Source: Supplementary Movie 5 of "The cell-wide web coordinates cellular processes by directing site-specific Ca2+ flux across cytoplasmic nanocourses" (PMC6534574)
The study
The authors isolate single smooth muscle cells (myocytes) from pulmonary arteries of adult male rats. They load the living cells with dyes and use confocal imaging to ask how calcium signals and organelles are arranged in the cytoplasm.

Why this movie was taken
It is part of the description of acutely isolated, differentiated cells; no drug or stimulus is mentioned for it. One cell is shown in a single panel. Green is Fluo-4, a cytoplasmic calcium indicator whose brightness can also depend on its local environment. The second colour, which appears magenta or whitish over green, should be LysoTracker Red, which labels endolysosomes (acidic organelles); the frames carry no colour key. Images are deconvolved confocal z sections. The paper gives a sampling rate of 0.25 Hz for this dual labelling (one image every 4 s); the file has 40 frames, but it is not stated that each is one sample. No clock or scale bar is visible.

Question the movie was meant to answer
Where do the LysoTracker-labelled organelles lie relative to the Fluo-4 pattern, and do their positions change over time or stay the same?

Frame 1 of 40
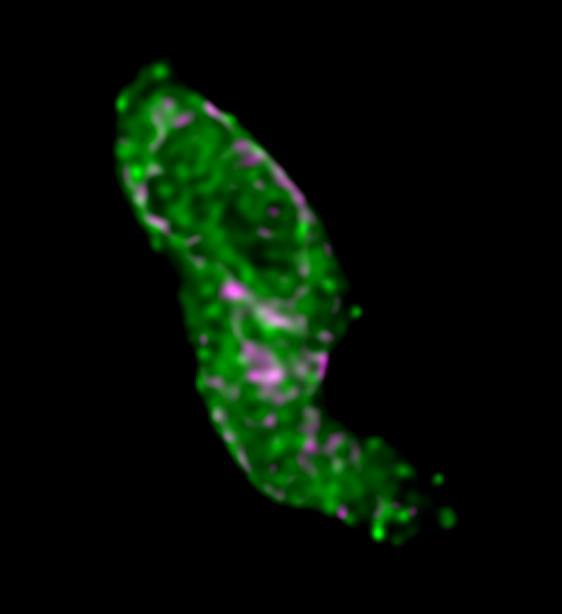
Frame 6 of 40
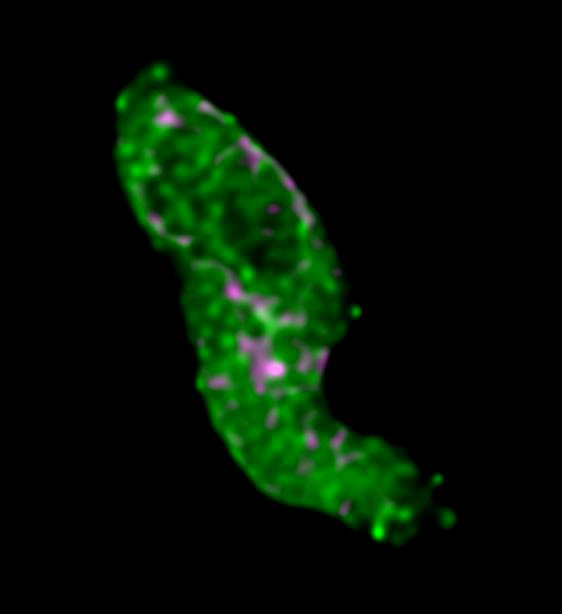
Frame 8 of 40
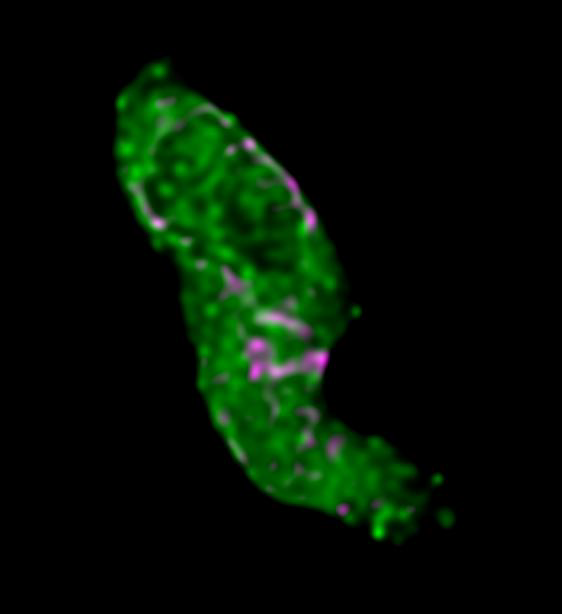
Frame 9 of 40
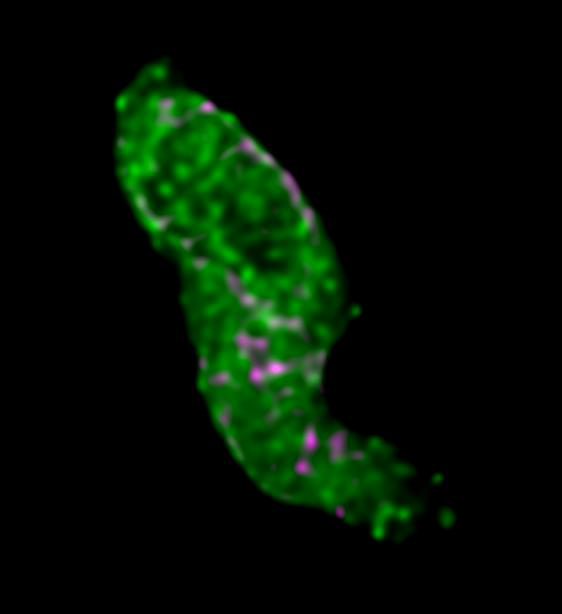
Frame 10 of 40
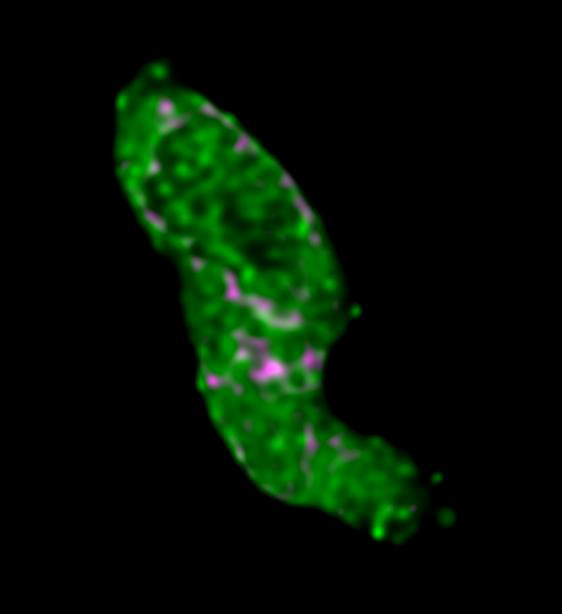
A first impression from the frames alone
Two intranuclear-looking endolysosome sites often light together and sometimes appear joined. Seen: two small LysoTracker spots recur at nearly the same pair of sites, together in frames 1, 6, 7, 14, 22, 31, 34 and 40. In frame 2 they look joined as a dumbbell, and in frame 5 a short strand links one toward the convex flank. Seen together so often, they may not be independent visits. Inference: one tubule or one narrow cytoplasmic fold could cross the optical section at two points. Known: other work on pulmonary arterial myocytes describes cytoplasmic invaginations crossing the nucleus [PMC7587525]. Acidic stores within such folds would place a calcium source close to chromatin. No nuclear marker confirms that the oval is a nucleus.

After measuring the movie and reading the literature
Paired acidic-organelle spots inside a muscle cell's nucleus-like oval
In one resting artery muscle cell, dots of a dye for acidic organelles keep returning to a few fixed places inside an oval that looks like the nucleus, and two of these places, about half a micrometre apart, are bright together in 14 of 40 frames, somewhat more often than chance predicts, though the link is not secure.

What cannot be tested comes first. This is one cell with no nuclear label, z-stack or raw data, so neither the dots' position inside a nucleus nor a shared fold is demonstrated.

What is seen is solid. Inside the dim oval, which looks like the nucleus, LysoTracker signal returns to fixed places. A and B, the reader's pair, are bright in 17 and 22 of 40 frames; a third, C, in 11. Away from them, places at least 20 px inside the oval reach 6 at most; close to the rim other strands recur. All eight joint frames the reader listed are correct.

Are A and B linked? Both are bright in 14 of 40 frames against 9.3 expected (p=0.0016, circular shift 0.025), but not significantly so at lower thresholds, and in 11 further frames only one is bright. Their intensities correlate at 0.46, higher than all but one of 526 pairs of other sites. C, at a similar distance from A, is uncorrelated with either. Counting A-B as the best of three pairs, p is 0.005 raw and 0.043 after removing trend and LysoTracker outside the nucleus. Removing total LysoTracker and sharpness as well leaves 0.28, p=0.14: not significant. The link is suggestive, and the pair was picked in these same frames.

The join is rare. Frame 2 is a true dumbbell, 1 of 14 joint frames; the rest show practically nothing between the dots. Frame 5 shows a strand from A to the convex flank.

Flicker does not prove movement. No memory between frames was found across 35 LysoTracker sites, so photon noise sharpened by deconvolution may contribute. A simulated static cell flickered less at A and B and gave the observed pairing in 1 of 180 runs, but nearly matched C, and its settings are guesses.

The leading reading, about 40%, is one envelope fold meeting the section near A and B. Such folds exist in these cells: the paper shows them by ER-Tracker, lamin A, emerin and electron microscopy. Against it, Fluo-4, bright in the authors' nuclear nanocourses, is not raised at either dot. Organelles in a dent above or below the plane, and noise, are each about 25%.

Fig 2g appears to be frames 3 and 4 of this movie, with a dot near B unmarked; no nuclear endolysosome site is described in the passages found. The nearest opened paper, PMC5362417, shows late endosomes in envelope folds of cultured cells. What would be new is the native arterial myocyte, in one cell, pending an envelope label and fast z-stacks.

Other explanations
1) Organelles in a dent just above or below the plane, seen by blur or z movement (z resolution 540 nm): about 25%. For: no z-stack; Fluo-4 not raised. Against: common focus jitter should also couple C, and does not, unless C lies on the other side.
2) Faint static organelles made to flicker by photon noise and deconvolution, with chance pairing: about 25%. For: LysoTracker has no memory between frames at any scale of the cell (median lag-1 autocorrelation -0.01 at 35 sites, CV 0.47); fully corrected pairing is not significant; simulated C flicker (CV up to 0.69) nearly reaches the observed 0.75. Against: simulated A and B CV reach only 0.48 and 0.53 against 0.91 and 0.80 observed, and the observed A-B correlation arose in 1 of 180 runs. Simulation settings are guesses and its texture is grainier than the movie, so it does not exclude noise.
3) Two independent folds or visits: about 7%. For: 11 solo frames, little bridging. Against: the correlation.
4) Cell-wide changes in LysoTracker brightness or sharpness: about 3% as whole cause, but they account for part: A-B falls from 0.46 to 0.28.

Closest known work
Nearest opened: PMC5362417 (passages). Same: Rab7+ late endosomes inside SUN2-lined nuclear-envelope invaginations, some live time-lapse. Differs: cultured stromal and cancer cells given vesicles; Rab7, not LysoTracker; no paired sites or timing in passages read.
PMC7563309 (opened, passages): review; late endosomes in such folds are often elongated, 'a sword in its scabbard', close to the geometry proposed here.
PMC7587525 (opened, passages): same lab; invaginations in these myocytes, lysosome-SR junctions perinuclear; no lysosome in an invagination in passages read.
PMC9243388 (opened, passages): review of nucleoplasmic reticulum citing the late-endosome work.
Seen in search only, not opened: PMC8363911, PMC10415338, PMC4126599.
What is left as new: possible endolysosomes at fixed, partly co-lighting sites within the nuclear outline of a native, differentiated arterial myocyte, seen in 1 cell.

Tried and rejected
Common focus jitter as sole cause: C does not co-vary. Cell-wide brightness/sharpness as sole cause: not shown, but it removes significance (0.28, p=0.14). Regular A-B bridge: rejected, 1 of 14. Strong rim coupling of A or B: none at five sites, rho -0.23 to 0.27. Fluo-4 change with lighting: none (A 0.02, B 0.20, C -0.16, all p>0.2). Lagged transfer between A and B: no clear lag. First interior control: withdrawn as partly circular, replaced in a check. Movie 6 stable-dot comparison (CV 0.10, position SD <1 px): different dye and brightness, only suggestive; the fainter Movie 6 dot has CV 0.47.

